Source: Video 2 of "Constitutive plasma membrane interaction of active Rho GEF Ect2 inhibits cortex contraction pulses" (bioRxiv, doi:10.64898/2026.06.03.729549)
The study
The authors express a shortened, constitutively active Ect2 that lacks its autoinhibitory N-terminal region and nuclear localization signal (EGFP-ΔN-Ect2, labelled dN-Ect2) in non-dividing human U2OS osteosarcoma cells, and study how it affects Rho activity driven by another group of Rho activators, the Lbc-type GEFs.

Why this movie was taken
Nocodazole (30 µM) depolymerizes microtubules, which can release and activate the Lbc-type GEF GEF-H1. Top row: EGFP control; bottom row: dN-Ect2. Left (Pre): before nocodazole; right (Post): the same cells 45 min after addition. All panels show only a red fluorescent Rho activity sensor (mCherry-Rhotekin RBD), which moves from cytosol to plasma membrane on binding active Rho. TIRF imaging at the cell's attached surface; false colour, apparently purple (low) to yellow (high). One frame every 20 s; printed clock 00:00 to 16:20 min:sec, Pre and Post recordings played side by side. Scale bar 20 µm.

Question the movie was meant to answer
How does the Rho sensor signal behave over space and time before and after nocodazole, and does this differ between control and dN-Ect2 cells?

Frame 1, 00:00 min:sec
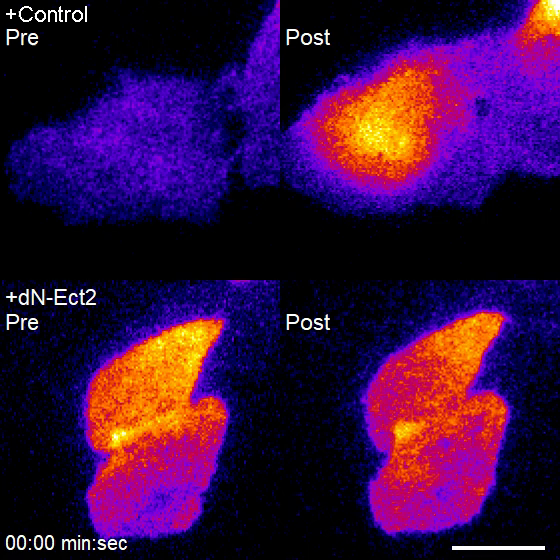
Rho is a membrane-anchored switch: GEFs load it with GTP, and active Rho then drives actin assembly and, through ROCK, myosin contraction of the cortex. Lbc-type GEFs such as GEF-H1 both activate Rho and, from other work, can bind active Rho through their PH domains, a positive feedback that can produce pulses or waves when coupled to delayed inhibition. Microtubules hold GEF-H1 inactive, so nocodazole should release it. The experiment asks how this circuit behaves when dN-Ect2, a constitutively active GEF, is also supplying active Rho.

Before nocodazole, the spread control cell recruits little Rhotekin RBD to its attached cortex, and does so almost evenly, suggesting low basal Rho activity. After 45 min in the drug, the sensor is strongly concentrated beneath the cell centre and falls off toward the margins, while a neighbour also has a bright region. This fits GEF-H1 release, but one frame cannot distinguish a passing pulse from a stable zone.

The dN-Ect2 cells, apparently two abutting, already show high sensor signal before nocodazole, strongest in one cell and near their shared boundary. Afterward their signal is similar or slightly lower, so no comparable gain is evident. Sensor expression may differ between cells, making each cell's Pre/Post comparison safer than absolute brightness.

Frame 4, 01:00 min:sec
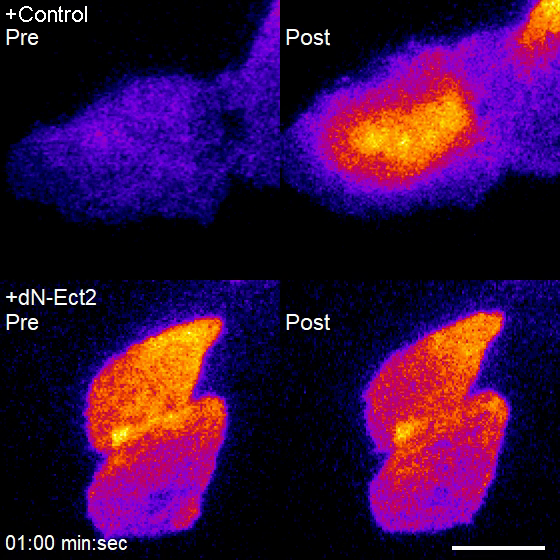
In the nocodazole-treated control cell, a zone of active Rho is travelling across the attached cortex toward the neighbour. Rhotekin RBD gradually leaves the cortex near the upper margin while new signal builds on the neighbour-facing side. That edge advances about 9 µm in the first 40 s, roughly 0.2 µm/s, and then stops close to the cell contact, so the compact zone becomes a curved band while the core beneath the cell centre stays active. The cell outline barely moves, so cell migration does not explain the shift.

Gain at one edge with loss at another is what one would expect if active Rho recruits its own GEFs locally and slower inhibition follows, probably through released GEF-H1, though neither GEF nor inhibitor is imaged. Cortical flow could also carry some of the signal.

Before nocodazole the same cell shows only faint fluctuations. Both dN-Ect2 recordings keep their pattern, including the persistent focus near the cell boundary, so Rho there is high but nearly static so far.

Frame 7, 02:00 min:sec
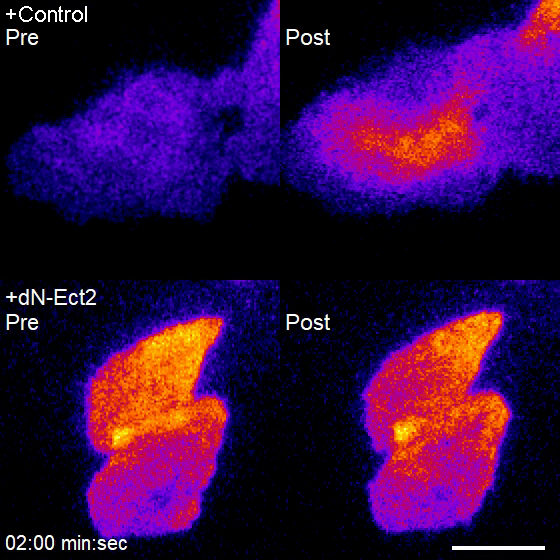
In the nocodazole-treated control cell, inactivation of Rho now outpaces activation. Over a minute Rhotekin RBD progressively leaves the attached cortex, first from the upper and outer-end side of the zone and then from its core, leaving a weaker crescent toward the lower and neighbour-facing side. The edge facing the neighbour no longer advances, but it has reached the cell contact, so it has probably run out of cortex rather than lost the ability to spread. The order of loss, earliest where activity was earliest, fits a pulse that swept toward the contact and is now decaying behind itself. The neighbour's active region also weakens.

A decline after a peak is expected if active Rho builds its own delayed inhibitor. In U2OS cells GEF-H1 activates Rho within seconds while myosin, modelled as the inhibitor of GEF-H1, arrives over minutes (PMC7710677). Bleaching alone would not explain the uneven loss, with the cell's surrounding low-level signal largely maintained.

The dN-Ect2 cells keep their high plateau and boundary focus through the same minute, with or without nocodazole, and the untreated control stays low without a clear pulse.

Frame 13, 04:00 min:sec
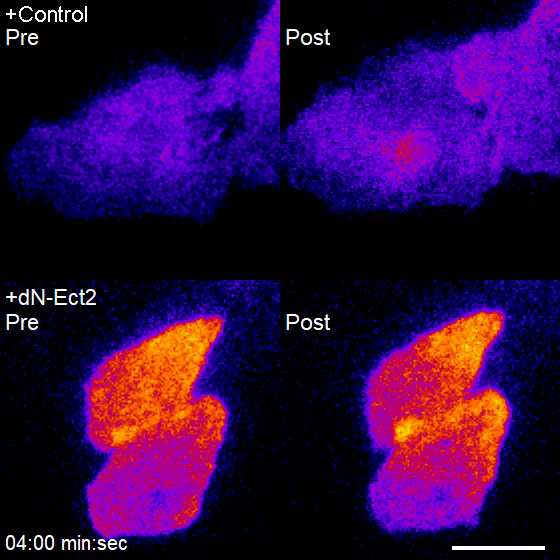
In the nocodazole-treated control cell, the Rho pulse is ending. Rhotekin RBD leaves the attached cortex quickly until about 03:00, then more slowly. The arm that reached the neighbour contact is lost early and the outer-end lobe lingers before fading, leaving one weak focus a few micrometres wide beneath the cell centre. This suggests that inhibition outlasts local activation, with residual GEF activity probably holding on longest at the centre.

The neighbour's bright far region fades too, but its cortex beside the contact hardly changes while the main cell's cortex next to it falls to about a third. The neighbour's sharp edge therefore emerges because the main cell goes quiet, not because a new patch fires. That steadiness argues against a global focus drift or bleaching.

In the lower dN-Ect2 cell, active Rho is moving slowly around the periphery in both recordings: it declines on the flank nearest the boundary focus and gains modestly on the far flank. Neither recording shows a pulse like the control's. The untreated control brightens faintly in its upper centre, still far below the treated cell.

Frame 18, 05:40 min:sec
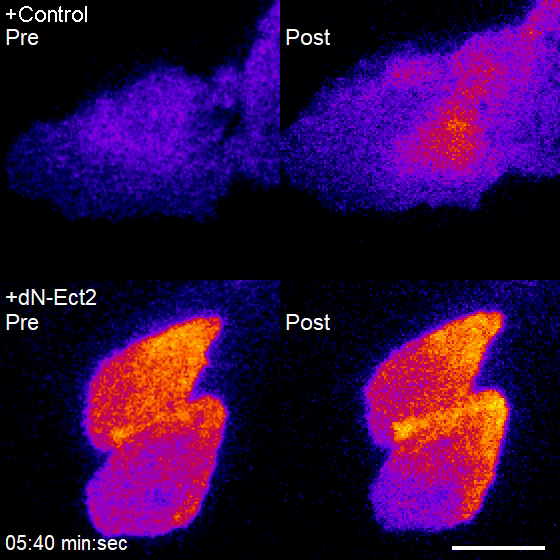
A second Rho pulse is starting in the nocodazole-treated control cell, so its cortex is excitable rather than spent after the first. The residual central focus dims until about 04:40 as Rhotekin RBD returns as a strip on the main cell's side of the neighbour contact, roughly 13 µm away, where the first pulse had died early. The strip builds slowly to 05:00, then brightens faster and spreads inward to meet the old focus, while a smaller patch appears separately at the upper margin. Slow onset followed by rapid rise suggests self-amplification, probably GEF-H1 recruitment by active Rho. Restarting where activity ended early suggests that inhibition there has had longest to relax.

The neighbour's cortex beside the contact also rises by about a third from 04:00, so mechanical coupling across the contact is possible, but overlapping cells could blur the two signals.

The untreated control reaches the top of a faint swell near 04:20–04:40, about a third above its starting level in the upper centre, and then begins to dim. It looks like a weak basal pulse.

After nocodazole, the lower dN-Ect2 cell strengthens Rho along its boundary and far flank as its focus-side flank dims; before nocodazole the same exchange is slower. This is redistribution along the periphery, not a pulse.

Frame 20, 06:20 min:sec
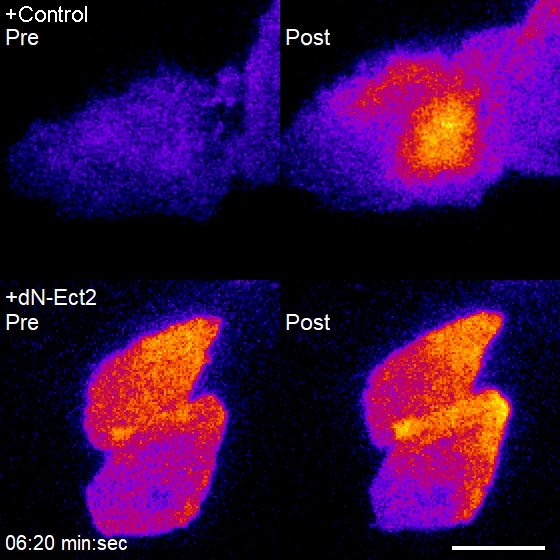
The nocodazole-treated control cell is carrying its second Rho pulse away from the neighbour contact and across its attached cortex. Rhotekin RBD rises steeply between the contact and the cell centre, forming a core roughly 15 µm across in 40 s. The strip beside the contact that started this pulse is still gaining, only more slowly, so the pulse is expanding without yet leaving inactive cortex behind. Activation reaches progressively more distant cortex at about 0.1–0.2 µm/s, as self-amplifying Rho that recruits its own GEF would do. This cortex was strongly active in the first pulse, so its second firing shows that it has recovered.

Over the same 40 s, the small patch at the upper margin becomes a band reaching about 10 µm toward the cell's outer end, mostly after 06:00. It grows separately from the core, so this pulse has two starting regions. The cell outline barely shifts, so Rho is being activated in new cortex. That faster apparent speed, a few tenths of a µm/s, could reflect a spreading front or nearly simultaneous firing of cortex close to threshold.

The untreated control continues down from its faint swell. Both dN-Ect2 recordings keep their high, patterned signal, with no pulse.

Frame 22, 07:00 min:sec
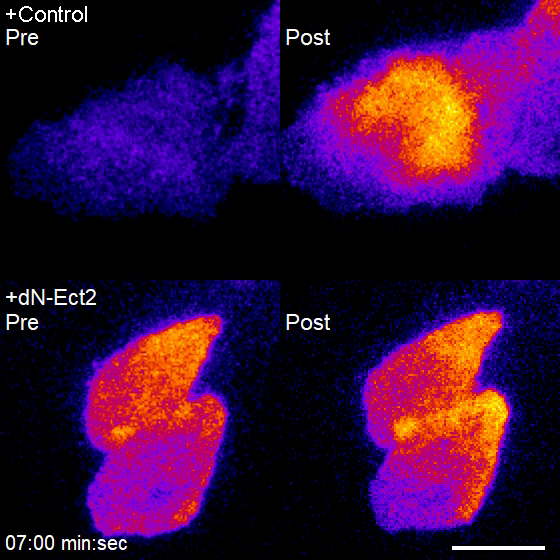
The nocodazole-treated control cell is still in the amplifying phase of its second Rho pulse, and two active areas have now joined. The central core stays strong while the upper band gains Rhotekin RBD steadily through 06:40 and 07:00. The gap between them fills, leaving one hooked zone around a less active bay. Most of the band intensifies where it already was, and its outer edge advances only a few micrometres in 40 s. This favours cortex already near threshold firing locally, with slower spread at the edge, over a single fast front. The growth again fits self-amplification, probably through released GEF-H1.

The contact strip where this pulse began is now at its own peak. The zone stops there because that is about where the cell ends, so the only rested cortex left to recruit lies toward the centre and outer end.

The untreated control remains low. In dN-Ect2 cells, Rho stays high along the same boundary and far flank after nocodazole, without a pulse.

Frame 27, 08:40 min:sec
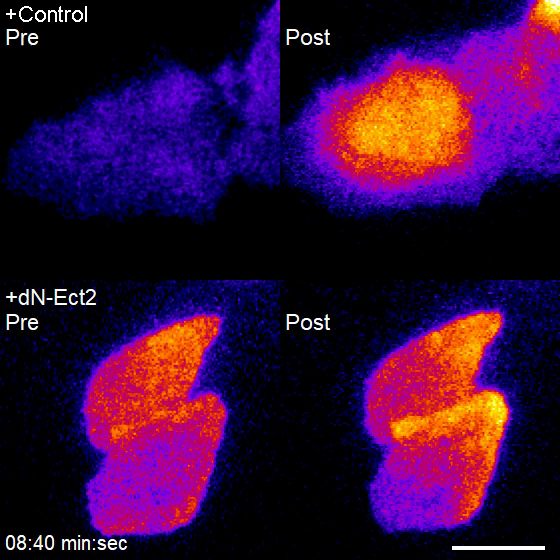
The second Rho pulse in the nocodazole-treated control cell reaches its peak and begins to turn over. Active Rho fills the less active bay by 07:40, turning the hook into one zone about 25 µm across, strongest near 07:40–08:00. Filling from several sides fits self-amplification in cortex already near threshold. The sweep from the contact to the far lower cortex has taken nearly 2 min. Rhotekin RBD then declines modestly, first beside the contact and along the upper margin, which fired earlier, while the later-firing outer-end side stays strongest. That order again suggests delayed inhibition following activation. The zone stops short of the outer and lower margins, so spread is probably limited there by fewer released GEFs or stronger inhibition.

The neighbour's far region, which faded during the first few minutes, fires again steeply by 08:20. A small focus elsewhere in the neighbour rises from about 07:40 and is just past its peak at 08:40, so this cell also pulses, on its own schedule.

In nocodazole-treated dN-Ect2 cells, the boundary focus merges into a more continuous band of active Rho, brightest where the band meets the lower cell's far flank. Before the drug, active Rho in that cell has crept from the far flank toward the free end. Neither recording pulses, and the untreated control stays low.

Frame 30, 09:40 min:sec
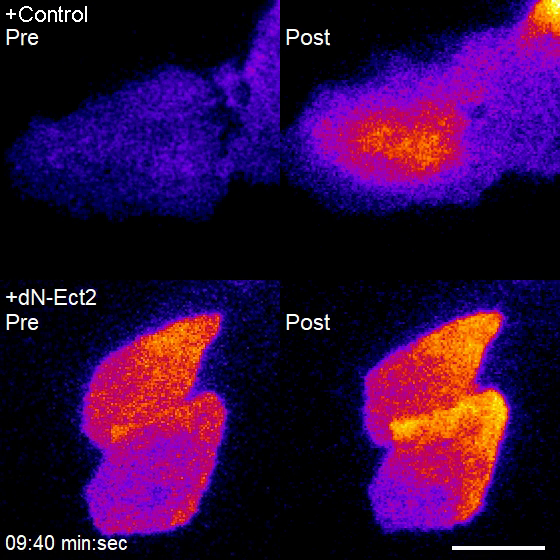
The nocodazole-treated control cell is shutting down its second Rho pulse, and its cortex inactivates in much the same pattern as after the first. Rhotekin RBD leaves the upper margin first, then the outer-end side and the neighbour-facing shoulder, with a steeper drop across the whole zone after 09:20. A weaker core about 15 µm long remains beneath the lower cell centre. The outer-end side, strongest at 08:40, is now fading too, so late firing delayed its inactivation only briefly. The repeated retreat toward the centre suggests stronger or longer-lasting GEF activity there, probably released GEF-H1 outlasting actomyosin-linked inhibition. Summed over the cell, active Rho was highest near 00:20 in the first pulse and near 07:40 in the second, a cycle of about 7 min.

The neighbour loses its small focus, but its far region stays highly active, so focus drift cannot explain the decline.

Nocodazole-treated dN-Ect2 cells hold their boundary band and bright far flank without pulsing. Untreated dN-Ect2 cells hardly change over this minute, and the untreated control sits at its lowest level.

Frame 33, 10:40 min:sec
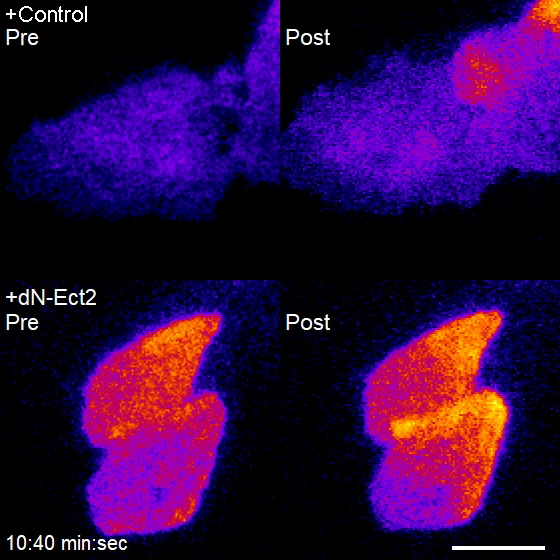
The nocodazole-treated control cell ends its second Rho pulse while its neighbour starts another. Rhotekin RBD leaves most of the main cell's cortex between 09:40 and 10:00, then more slowly, splitting the core into two remnants. The outer-end one fades first and the one beneath the cell centre lasts longest, leaving only a faint focus by 10:40. Fast loss with a slow tail again suggests that delayed inhibition outlasts most GEF activity.

In the neighbour, active Rho builds from about 10:00 into a patch roughly 10 µm across with a sharp edge, probably at the cell contact. The same cortex made a weaker rise from about 04:00 that peaked near 07:00 and had fallen back by 10:00, so the site has recovered and refired, about 6 min from one onset to the next.

The untreated control brightens again over its centre, by up to about a third locally, starting another faint swell. In treated dN-Ect2 cells, the boundary band dims modestly but remains high.

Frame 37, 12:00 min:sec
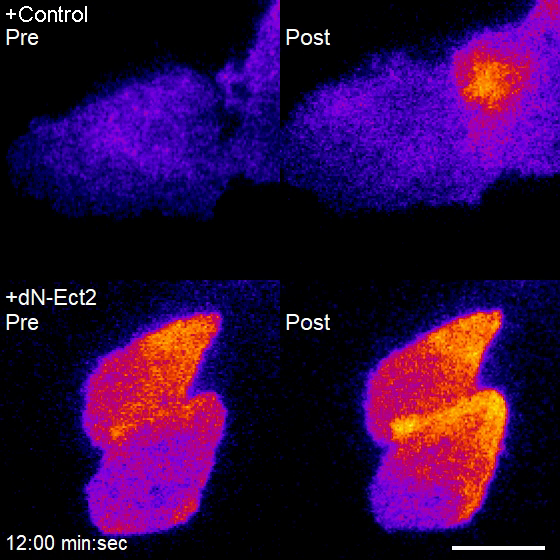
The neighbour of the nocodazole-treated control cell is now firing near the contact while its far region shuts down, so regions of one cell cycle out of phase. The patch gains Rhotekin RBD quickly until about 11:20, then more slowly. It reaches roughly 15 µm across by 12:00, spreading mainly into the neighbour, while the far region fades mostly between 11:00 and 11:40. The patch's sharp side stays fixed, supporting a cell boundary that confines activation. From about 11:00, weaker Rho activity extends some 10 µm along that boundary. Its sharp side continues the patch's edge and most of it lies beyond the gap between the cells, so it is most simply the neighbour's pulse spreading along its own margin, though overlap could add some main-cell signal.

The main cell's last central focus disappears by 11:40, leaving cortex that is low but probably recovering. A faint rise near its outer upper margin may be the start of a third pulse.

The untreated control completes a second faint swell, its mean sensor signal rising by roughly a quarter since 09:00; small basal pulses evidently exist without the drug. The dN-Ect2 cells stay high and patterned, and do not pulse.

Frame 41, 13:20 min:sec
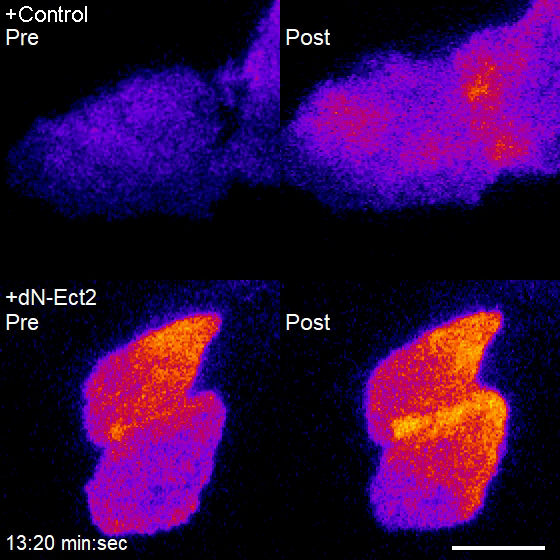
The nocodazole-treated control cell is starting a third Rho pulse, from two separate regions. Near the outer upper margin, Rhotekin RBD gathers into a patch about 10 µm across by 12:40 and nearly 20 µm by 13:20. From about 13:00 a second patch rises near the cell centre, on its neighbour-facing side. The cortex right beside the contact, where the second pulse began, lags behind this central patch. Initiation therefore probably depends on which cortex recovers first, not on one fixed pacemaker.

The strip along the contact also strengthens and forms a focus at its lower end. This focus lies just across the contact, in the neighbour, and a dimmer gap separates it from the main cell's central patch, so it is more likely the neighbour's own activity. The neighbour's upper patch stays strong until 12:40, then shrinks quickly to a small remnant, consistent with delayed inhibition.

In the untreated lower dN-Ect2 cell, Rho activity drops by about a fifth along the far flank and begins to rise on the focus-side flank, continuing its slow movement around the periphery. Treated dN-Ect2 cells keep their boundary band, slightly dimmer at its far end. The untreated control still holds its faint swell.

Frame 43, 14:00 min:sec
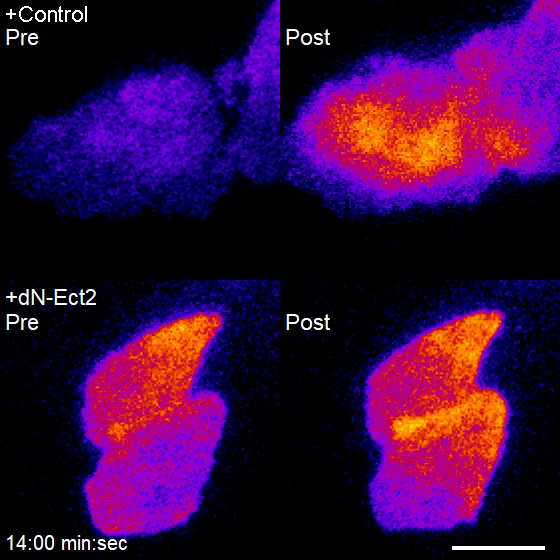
The nocodazole-treated control cell moves from slow onset into steep amplification of its third Rho pulse. By 13:40 the outer-end patch and a central patch both gain Rhotekin RBD, about 15 µm apart. By 14:00 each has intensified sharply, their centres are about 12 µm apart and the cortex between them has filled, giving one zone roughly 30 µm long. Nearly simultaneous growth in place favours local self-amplification in cortex already near threshold, probably through GEF-H1 recruitment, over a single front crossing the cell.

The outer end refires about 6.5 min after its second rise, whereas the neighbour-facing core takes about 8 min. Cortex that fired late last time thus recovers on a shorter interval, which brings the cell closer into phase; local recovery times therefore probably differ. The focus just across the contact grows only modestly and does not lead this rise.

The neighbour's upper remnant fades, completing its shutdown. In the untreated control, the faint swell is still uneven and near its end. In the untreated lower dN-Ect2 cell, active Rho continues to leave the far flank and gain on the focus-side flank. The treated dN-Ect2 cells keep their boundary band, dimmer at its far end, without pulsing.

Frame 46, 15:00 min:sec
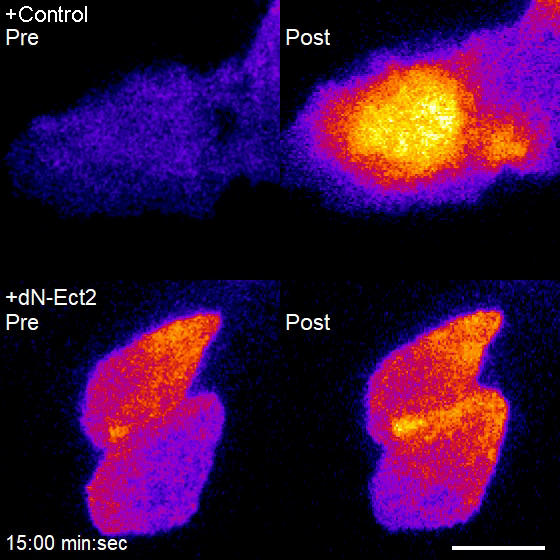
The nocodazole-treated control cell drives its third Rho pulse to its peak. Its two patches fuse by 14:20, and by 14:40 Rhotekin RBD fills a zone about 25–30 µm across, much the same area as the second pulse. Gain then slows by 15:00, as expected when delayed inhibition catches up with self-amplification. This peak follows the second by about 7 min.

The zone spreads about 10 µm toward the upper margin, roughly 0.2 µm/s and mostly before 14:40, but hardly moves toward the outer end. The strongest activity shifts toward the core's upper, neighbour-facing side. Just across the contact, the neighbour's focus strengthens modestly, still separated by a weaker gap; it has been rising slowly since before the main cell's steep phase, so the main pulse did not simply spread into it. The neighbour's far region also begins to brighten, possibly refiring.

The untreated control's faint swell fades, completing a second weak, short-lived rise. In the untreated lower dN-Ect2 cell, active Rho is now clearly stronger on the focus-side flank than on the far flank, reversing their earlier order. In treated dN-Ect2 cells, the boundary band and far flank dim slightly but stay high.

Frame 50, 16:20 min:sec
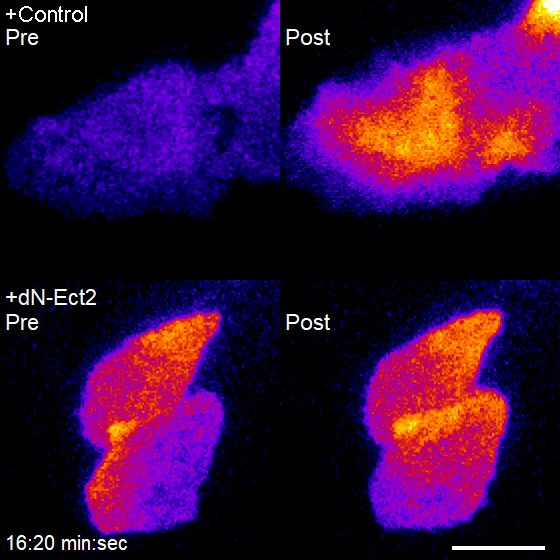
Delayed inhibition overtakes the third Rho pulse in the nocodazole-treated control cell. Rhotekin RBD holds near its plateau until about 15:40, then leaves the attached cortex faster, first from the upper, outer-facing shoulder. This leaves an L-shaped zone through the cell centre. The arm toward the upper margin persists, unlike in the earlier shutdowns, so the retreat route is not fixed; that cortex filled late this time. The neighbour's focus just across the contact also remains active. Meanwhile the neighbour's far region fires steeply, about 7 min after its last rise, so the cells share a similar cycle but keep separate schedules.

The lower untreated dN-Ect2 cell has swapped sides: active Rho now concentrates along its focus-side flank and up to the boundary focus, while the far flank has fallen to about half its earlier level. Across the recording the zone has crept from the boundary, along the far flank and free end, to this flank, most of a circuit in 16 min. This is a slow peripheral wave, unlike the control's central pulses. After nocodazole the boundary band persists and the far flank keeps fading.

The untreated control gains only a faint central rise. In these few cells, nocodazole therefore amplifies weak Rho fluctuations into large recurrent pulses, whereas dN-Ect2 accompanies high Rho that redistributes slowly without pulsing. Steady Rho supply probably keeps the inhibition engaged or blunts Lbc-GEF feedback; this sensor alone cannot distinguish these.

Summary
Rho GEFs load Rho with GTP; active Rho drives cortical actomyosin and recruits GEF-H1, which activates more Rho, while slower myosin-linked inhibition shuts it off (PMC7710677). Before nocodazole, the control cell's attached cortex keeps Rho activity low, with two faint swells near 04:20 and 11:40–13:00. After nocodazole, probably through GEF-H1 released from microtubules, Rho activity recurs in large pulses. The first is highest near 00:20, sweeps toward the neighbour contact and collapses by about 04:00. A second starts on the main cell's side of that contact at 04:40–05:40 and at the upper margin, sweeps the other way, peaks near 07:40–08:00 and ends by 10:40. A third begins at the outer end and centre around 12:20–13:20, rises almost everywhere within a minute, peaks near 15:00 and is declining at 16:20. Patches grow in place, fuse and sometimes spread at 0.1–0.2 µm/s, so this cortex behaves as excitable, with a cycle of about 7 min. The neighbour pulses on its own schedule.

The dN-Ect2 cells stay high before and after the drug and never pulse. Instead, the lower cell moves active Rho slowly around its periphery: most of a circuit before the drug, and about half a circuit, which then lingers on the far flank and fades, after it.

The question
In the control cell, nocodazole amplifies weak, low Rho fluctuations (local signal varying about 1.6-fold) into recurrent pulses about 25–30 µm across (about 3.4-fold; compare Post at 00:00, 05:40, 08:40, 13:20 and 16:20 with Pre). This matches other U2OS work in which nocodazole stimulates Rho dynamics rather than simply raising basal Rho (PMC7710677). The dN-Ect2 cells differ: Rho is already high and patterned in Pre, and Post shows no clear overall gain and no pulses, only slow peripheral redistribution. Relative fluctuation is even lower than in the untreated control, suggesting that weak basal pulses are damped too. The movie answers the descriptive question clearly for these cells, but only partly in general, because it shows one main control cell, a partial neighbour and apparently two dN-Ect2 cells. It does not show why pulses are absent: GEF-H1, myosin and dN-Ect2 levels are not imaged. Sensor expression and near-saturated sensor binding could also limit visible change. The untreated dN-Ect2 field dims by over a quarter, so bleaching or a real decline could contribute there, but neither explains opposite changes on opposite flanks.

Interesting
1. The initiation site and the direction of spread change: the second pulse starts beside the contact and at the upper margin, the third at the outer end and centre. Local refiring intervals range from about 6.5 to 8 min, so local recovery, rather than a fixed pacemaker, may choose the site. Moderately sure, from two onsets. Test: image Rho with GEF-H1 and myosin over many cycles, and trigger local Rho by optogenetics at different recovery times.

2. The lower dN-Ect2 cell's Rho zone travels around the cell edge over many minutes, in the same direction before and after the drug; a companion recording shows a dN-Ect2 cell with a clearer circling wave of about 9 min. Slow peripheral travel may be another mode of Rho patterning, rather than failed pulsing. Redistribution: fairly sure; wave: moderately sure, since less than one full circuit is seen. Test: record longer with EGFP-ΔN-Ect2, membrane and adhesion markers, with and without ROCK inhibition.

3. A focus at one end of the dN-Ect2 cells' shared boundary occupies about the same place before and after nocodazole, roughly 45 min or more apart. It could mark anchored GEF or a junction, or simply overlapping membranes. Position: fairly sure; cause: unsure. Test: image EGFP-ΔN-Ect2, a membrane marker and a junction protein together.

